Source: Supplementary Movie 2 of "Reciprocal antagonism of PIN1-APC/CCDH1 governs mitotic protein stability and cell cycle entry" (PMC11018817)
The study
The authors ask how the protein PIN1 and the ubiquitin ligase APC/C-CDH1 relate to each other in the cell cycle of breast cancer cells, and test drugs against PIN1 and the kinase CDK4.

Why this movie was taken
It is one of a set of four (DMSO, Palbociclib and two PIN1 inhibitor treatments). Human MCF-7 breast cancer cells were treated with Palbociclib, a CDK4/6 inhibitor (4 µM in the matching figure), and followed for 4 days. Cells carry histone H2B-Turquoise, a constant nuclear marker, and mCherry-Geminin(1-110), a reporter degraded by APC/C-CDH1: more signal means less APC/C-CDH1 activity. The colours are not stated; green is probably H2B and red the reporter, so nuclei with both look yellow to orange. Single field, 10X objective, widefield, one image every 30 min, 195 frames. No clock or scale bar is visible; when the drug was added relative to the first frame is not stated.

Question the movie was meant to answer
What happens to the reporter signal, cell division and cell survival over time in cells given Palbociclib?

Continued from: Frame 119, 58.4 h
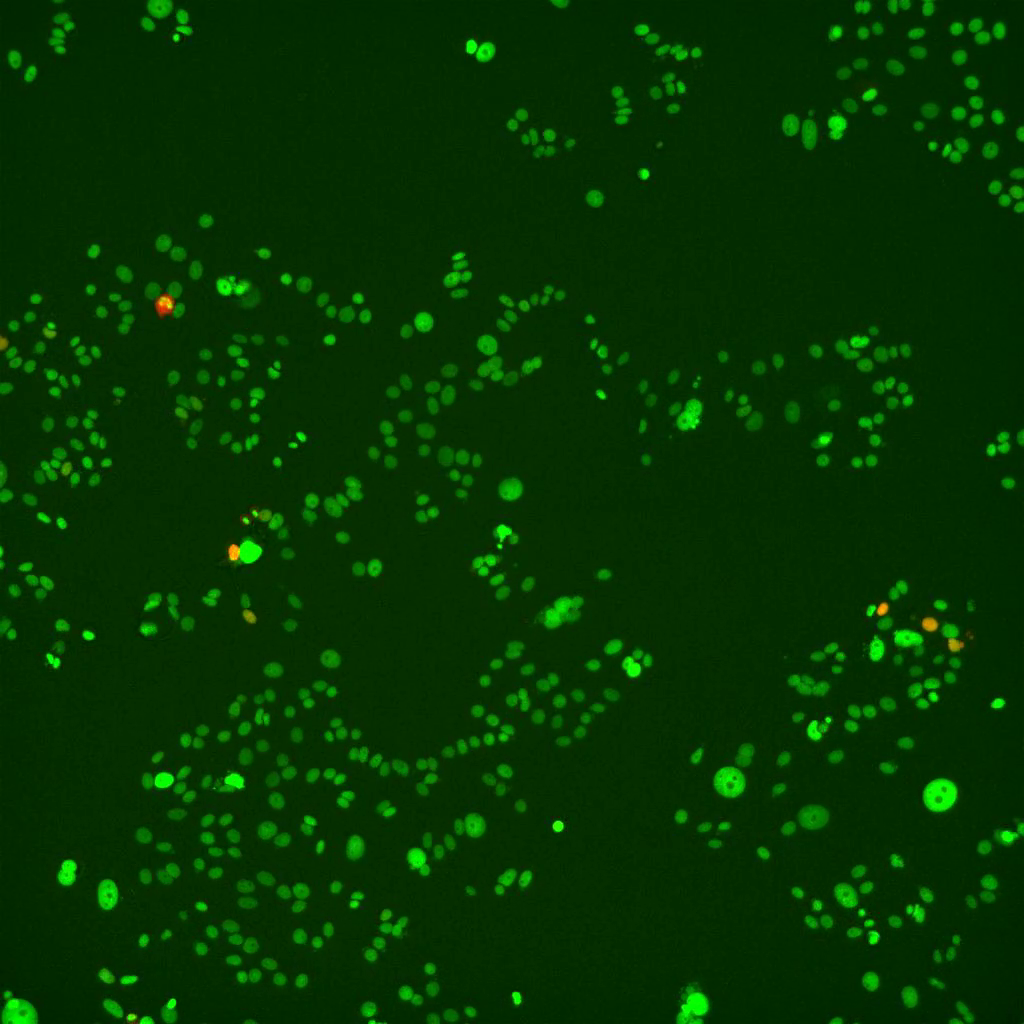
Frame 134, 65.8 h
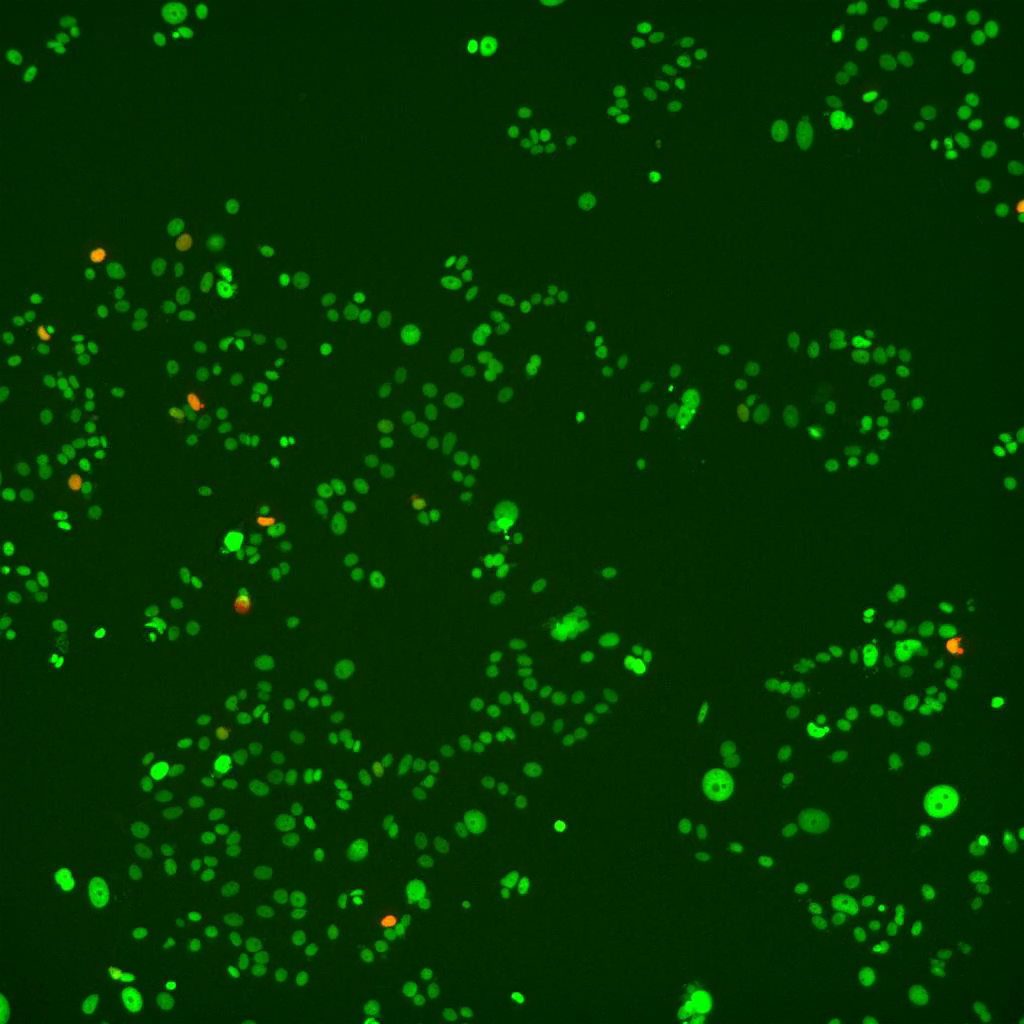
The Palbociclib arrest still holds most cells, but more are escaping. The earlier leakers finish mitosis: the upper-left escapee clears its reporter by 59.4 h, and the second left-centre neighbour spreads reporter through its rounded cell at 59.4 h and has lost it by 60.4 h. In the right-hand group the rich cells leave S/G2 by different routes. One rounds up at 63.3 h and is a low pair by 63.8 h. Another loses its reporter gradually from about 57 to 64 h while staying a single nucleus with constant H2B, so it left S/G2 without dividing, probably through APC/C-CDH1 reactivation. A third stays rich and irregular, so it may be delayed or damaged.

New cells follow. The slow riser below the left-centre pair reaches apparent mitosis at 65.8 h, while several upper-left and left-edge nuclei climb steadily to high Geminin. One nucleus at the lower edge of the lower-centre colony goes from faint to rich between 59.4 and 62.4 h, and two others there begin to gain, so even this long-arrested colony now leaks. APC/C-CDH1 is probably being switched off by cyclin E–CDK2 and EMI1; in other epithelial cells under Palbociclib, CDK2-driven entry of this kind did not depend on how often the drug was refreshed (PMC7576148). Waning drug could still contribute here. Widespread cell death is still absent.

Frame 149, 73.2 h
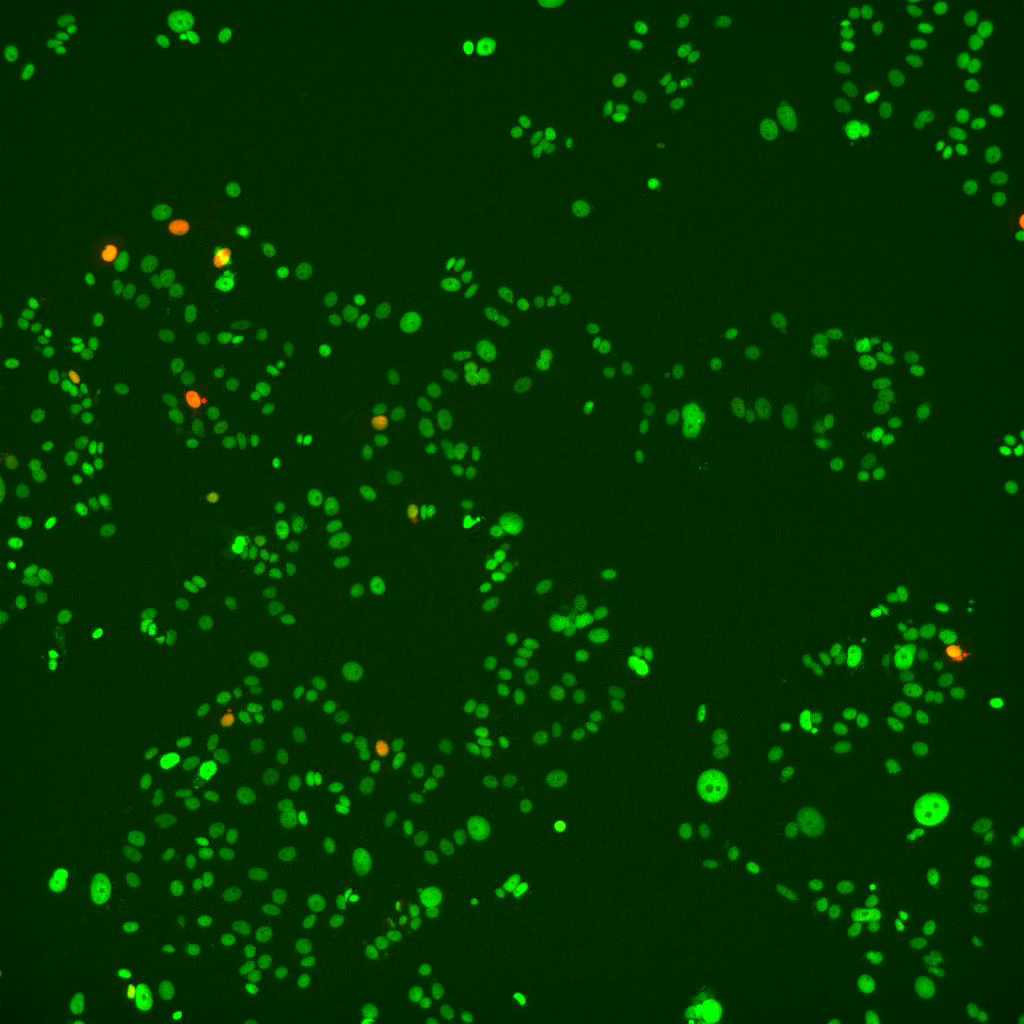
Most cells remain in the APC/C-CDH1-active, G1-like arrest about 48 h after the probable drug addition, while a small escapee pool keeps turning over. The slow riser below the left-centre pair finishes mitosis and loses its reporter by 66.3 h. The rich cell beside the bright clump spreads Geminin through its rounded body from 70.3 h and has cleared it by 71.3 h. One left-edge cell does the same at about 70.8 h, and a second loses its strong signal within about an hour, probably also at division. The first lower-centre escapee stays rich until 72.2 h, fills its rounded body with reporter around condensed chromatin at 72.7 h, and is left with only specks by 73.2 h, so it exits mitosis within half an hour.

Replacements are reaching S/G2: the two lower-centre nuclei that began gaining earlier climb steadily, as do nuclei in the central colony and the upper-left group, where three are now rich; one of these lies over a bright H2B clump. A faint right-hand nucleus instead fades without visible division, so weak APC/C inactivation can probably reverse. The right-hand irregular cell remains rich and stalled. Escape stays sporadic, and I see no widespread death.

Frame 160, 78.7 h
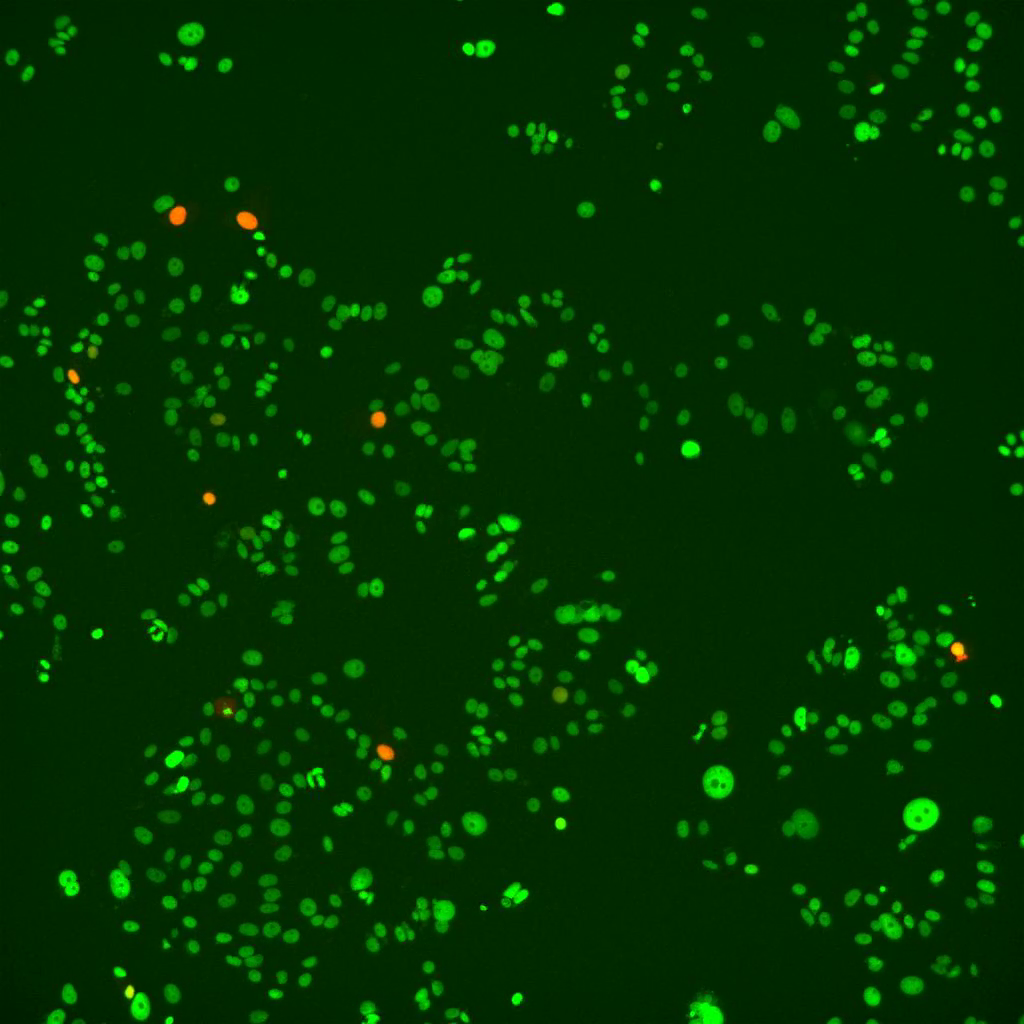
The Palbociclib arrest still holds most cells about 54 h after probable drug addition, while the small escapee pool both empties and refills. One upper-left cell is in mitosis at 73.7 h and has only reporter specks around its separating chromatin by 74.2 h, as APC/C destroys Geminin at mitotic exit. A rich left-centre cell shows that exit can fail: it rounds with reporter throughout at 74.2 h, its chromatin becomes irregular at 74.7 h, and by 75.2 h the reporter is gone. What remains is one diffuse, grainy H2B mass instead of two daughters, which persists to 78.7 h. This suggests mitotic exit without segregation, or early degeneration. The upper-left rich nucleus that overlapped a bright H2B clump moves clear of it and is still intact, so it is in S/G2.

The two lower-centre escapees now diverge. One spreads its reporter through a rounded body with compact chromatin by 77.7 h and is still there at 78.7 h, so it has entered mitosis but has not visibly exited; the other keeps gaining Geminin. Left-edge, central and isolated left-centre nuclei also climb, and a few low nuclei become faintly positive.

The large H2B mass in the right-central group collapses into one reporter-poor compact body between 75.2 and 76.2 h, probably dying, but loss remains local.

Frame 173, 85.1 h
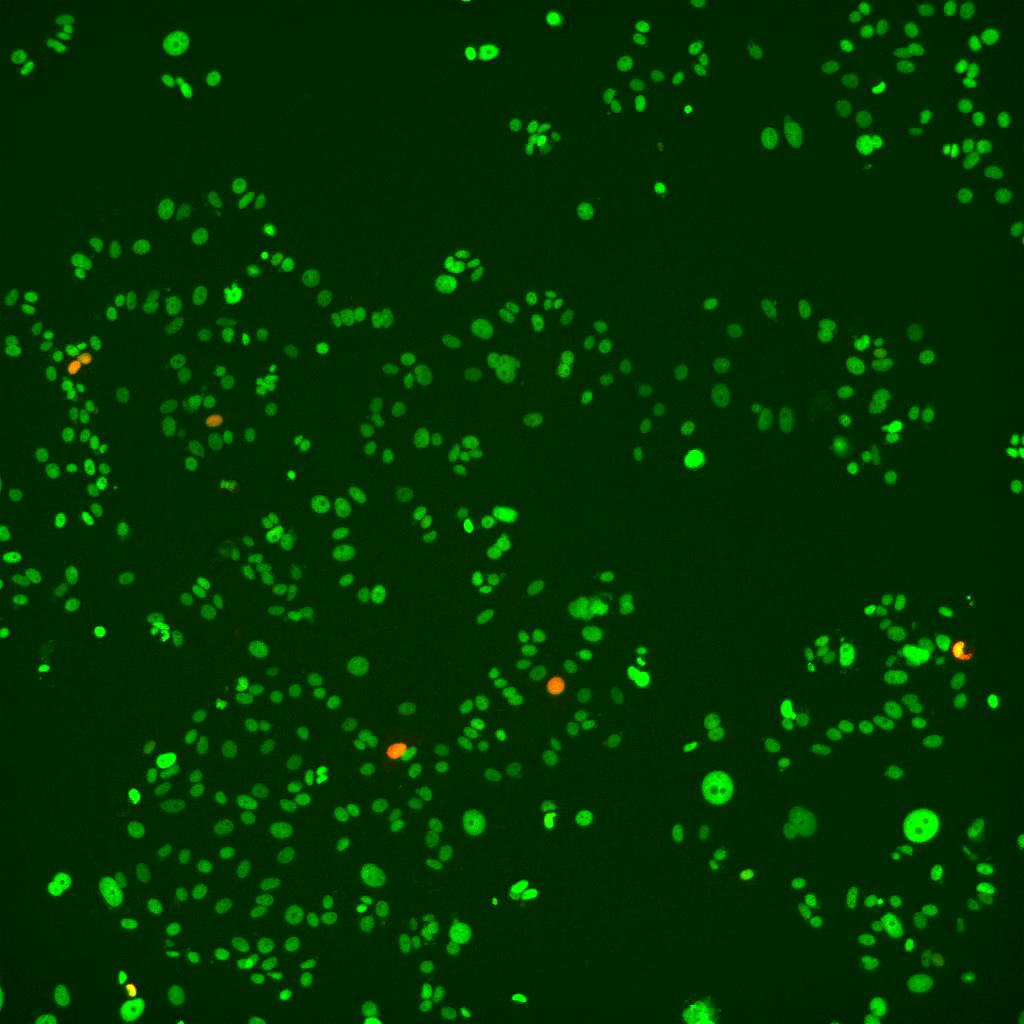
Palbociclib still holds most cells in the APC/C-CDH1-active state about 60 h after its probable addition, while a small escapee pool keeps turning over. The two upper-left cells enter mitosis in succession: one is condensed and reporter-filled at 79.2–79.7 h and clear by 80.2 h, when the other condenses; that one is clear by 81.6 h. The rich central cell rounds up at 80.2 h and has separated into reporter-poor chromatin masses by 80.7 h, and the isolated left-centre cell is in apparent anaphase at 85.1 h with little reporter.

Escape is not always successful. The rounded lower-centre cell stays mitotic-looking for about three hours, then shrinks to small, reporter-poor H2B fragments, suggesting mitotic death. Its companion escapee is still rich and undivided about 19 h after first gaining Geminin, slower than earlier leakers and perhaps delayed in S/G2.

Replacements arrive: a left-edge nucleus and one in the central colony become rich, and a left-centre nucleus climbs. An upper-centre nucleus instead fades without visible mitosis. The irregular right-hand cell is now crescent-shaped but still reporter-rich; it is stalled or damaged, and since it neither divides nor fragments its fate is unclear.

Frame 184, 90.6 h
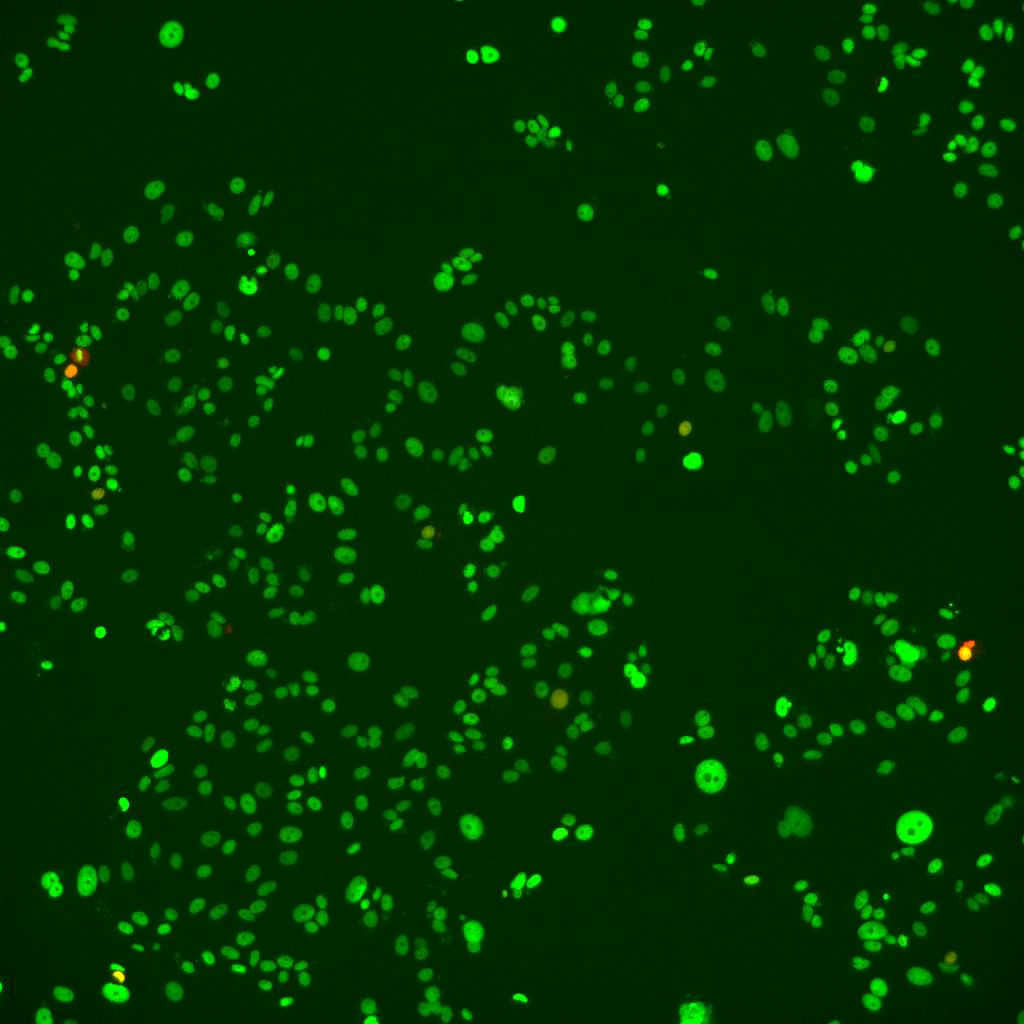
Palbociclib still holds most cells in the APC/C-CDH1-active, G1-like state about 66 h after its probable addition, and the escapee pool is now leaving S/G2 by two routes. Most go through mitosis. The slow lower-centre escapee finally gets there: its reporter fills the rounded cell around compact chromatin at 86.1 h, two reporter-bearing masses separate by 86.6 h, and the signal is gone by 87.1 h. It was therefore delayed rather than permanently blocked, although a compact bright H2B body that then drifts away leaves the quality of its division uncertain. The left-centre nucleus stays rich until 87.6 h, condenses with reporter all around it at 88.1 h and has lost it by 89.6 h; two clean daughters are hard to make out. One of the two left-edge rich cells is now in mitosis; its neighbour is still in S/G2.

The other route is exit without division: the large central nucleus dims sharply after 89 h while staying intact. APC/C-CDH1 has probably reactivated from G2, perhaps aided by stress signalling, leaving a replicated genome undivided. In other cells, such exit from G2 follows p53- and p21-dependent CDH1 activation after DNA damage (PMC5418196), but damage is not reported here.

A few low nuclei have become weakly positive, so new escapes continue. The right-hand crescent is now a lobed body that keeps its reporter, still without dividing.

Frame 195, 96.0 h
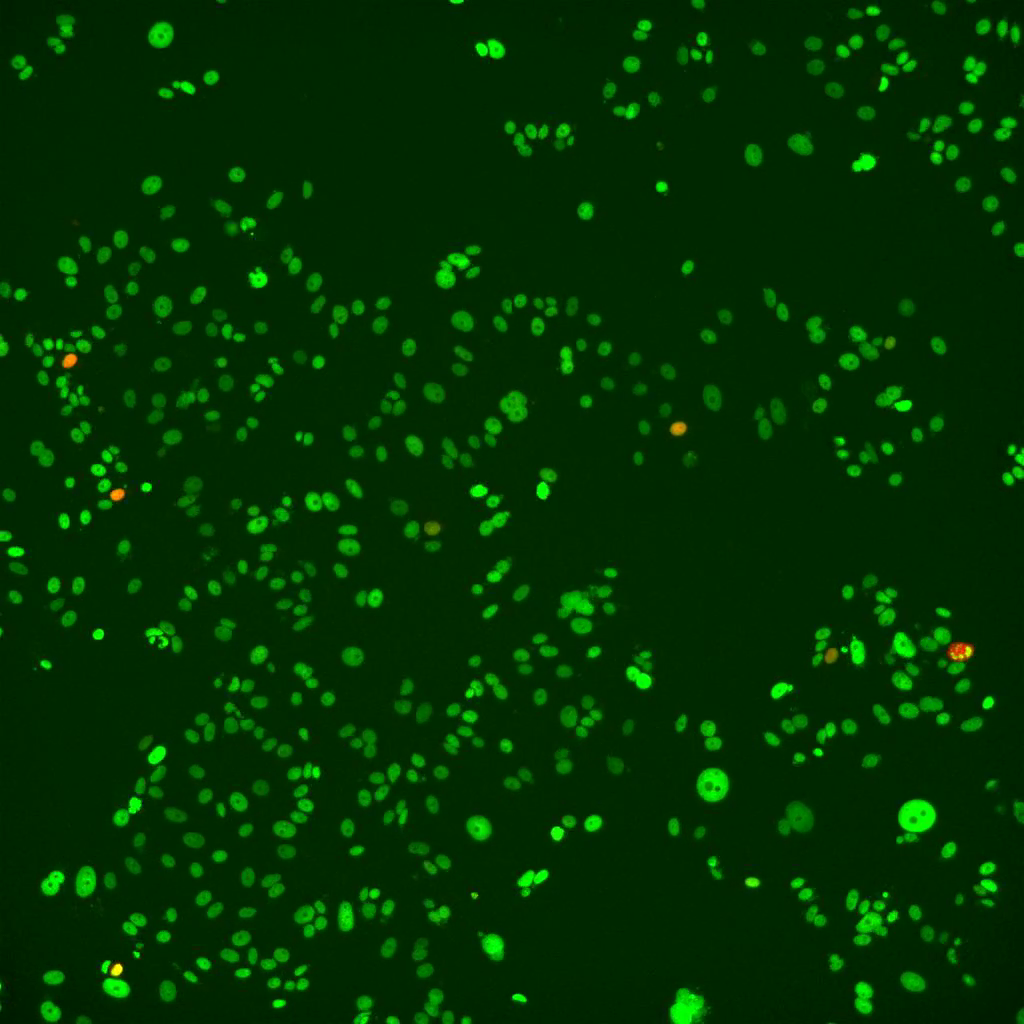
Palbociclib still holds most cells in an APC/C-CDH1-active, G1-like state about 71 h after its probable addition, yet a few keep slipping through. The left-edge mitotic cell has cleared its reporter by 91.5 h, while its neighbour remains rich and undivided. Another left-edge nucleus and one right of the central colony climb steadily to high Geminin, and a right-hand nucleus becomes visibly positive from about 93 h, consistent with continued S-phase entry, perhaps through CDK2.

The large central nucleus loses its remaining reporter by 91.5 h but stays single, supporting APC/C-CDH1 reactivation without division.

The long-stalled right-hand cell finally rounds up near 93.5 h: the reporter fills its body around scattered H2B clumps, and it stays that way to the end, more than two hours later. This looks like a prolonged, faulty mitosis that keeps APC/C off, although death is also possible. A compact, bright H2B body near the central riser shrinks and dims after 94 h, probably dying. Such losses stay isolated and the number of nuclei has held steady since about 45 h, so over this movie the drug response is mainly leaky cytostasis, not widespread killing. The arrested nuclei have meanwhile enlarged, so growth continues without division.

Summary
MCF-7 cells alternate between an APC/C-CDH1-active G1, in which the Geminin reporter is destroyed, and S/G2, in which it accumulates until mitotic exit. For about 24 h the population cycled freely: low nuclei became reporter-rich, rounded into mitosis, cleared the reporter within about 0.5–1 h and produced low daughters, and the colonies nearly doubled (0.0 and 23.3 h). At 24.7 h the field jumped and the background rose. The DMSO and PIN1-inhibitor dishes did the same at the same time, so the treatments were probably added then. Afterwards, committed cells kept dividing while few low cells replaced them. Clearly reporter-positive nuclei fell from about 30% at 24 h to about 20% at 33.2 h and 2% at 45.5 h, as expected when CDK4/6 inhibition blocks G1 exit but not S/G2 or mitosis. Hundreds of nuclei then stayed low to 96.0 h. From about 45 h, sporadic cells regained Geminin, and several divided, perhaps driven by CDK2; a few failed in mitosis. Other cells lost the reporter without visible mitosis. Death remained local.

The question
Reporter signal and division both collapse after about 24.7 h and stay low, while most cells survive. Nuclei rose from about 350 to 460 by 45.5 h, close to one last division for each reporter-positive cell, then held near 480 to 96.0 h with 1–2% positive. In the DMSO movie about a third stayed positive throughout and nuclei rose about fivefold after 24 h, to over 1,000 in the same area. Crowding or exhausted medium therefore cannot explain the arrest. The response is a sustained but leaky G1-like arrest with APC/C-CDH1 active. Low reporter alone cannot separate G1 from quiescence or senescence, or prove that CDK4 inhibition activates CDH1 directly rather than through RB-E2F. Other work supports both arms: in breast cancer cells, losing RB and CDH1 together overcomes a CDK4/6-inhibitor arrest synergistically (PMC4354291). Drug timing is inferred, each condition is one field, no death marker was used, and detached cells could be missed.

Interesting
1. Some interphase cells, including very large ones, lose Geminin over about 2–7 h at constant H2B and without mitosis (near 12–19, 23–28, 32, 38–41, 57–64 and 90 h). This could be G2 exit through APC/C-CDH1, favouring polyploidy. The loss without mitosis is well supported, the mechanism only moderately. Two such fades began before 24.7 h and a giant nucleus does the same in DMSO, so drug is not required. Test with DNA content, a degradation-resistant reporter and CDH1 knockdown.

2. Escape is sporadic and sometimes paired: two left-centre neighbours rose in parallel from about 45 h. In other epithelial cells, Palbociclib leaves a delayed entry route through slow, fluctuating cyclin E-CDK2 activity (PMC7576148). Escape is fairly certain, its cause and any inheritance speculative. Test with lineage tracking, a CDK2 activity sensor, CDK2 inhibition and drug replenishment.

3. Arrested nuclei keep enlarging: the median area of low nuclei grows about 1.5-fold from 33.2 to 96.0 h, but barely changes in DMSO or under the PIN1 inhibitors, even as reporter falls there. Growth therefore continues while division stops. In other work on MCF-7 and RPE1 cells, such overgrowth under Palbociclib drives lasting cell-cycle exit after release (PMC10659931). The enlargement is fairly sure, though spreading or ploidy could contribute; its consequence here is untested. Test by measuring cell volume and DNA content, then washing out drug, with and without mTOR inhibition.

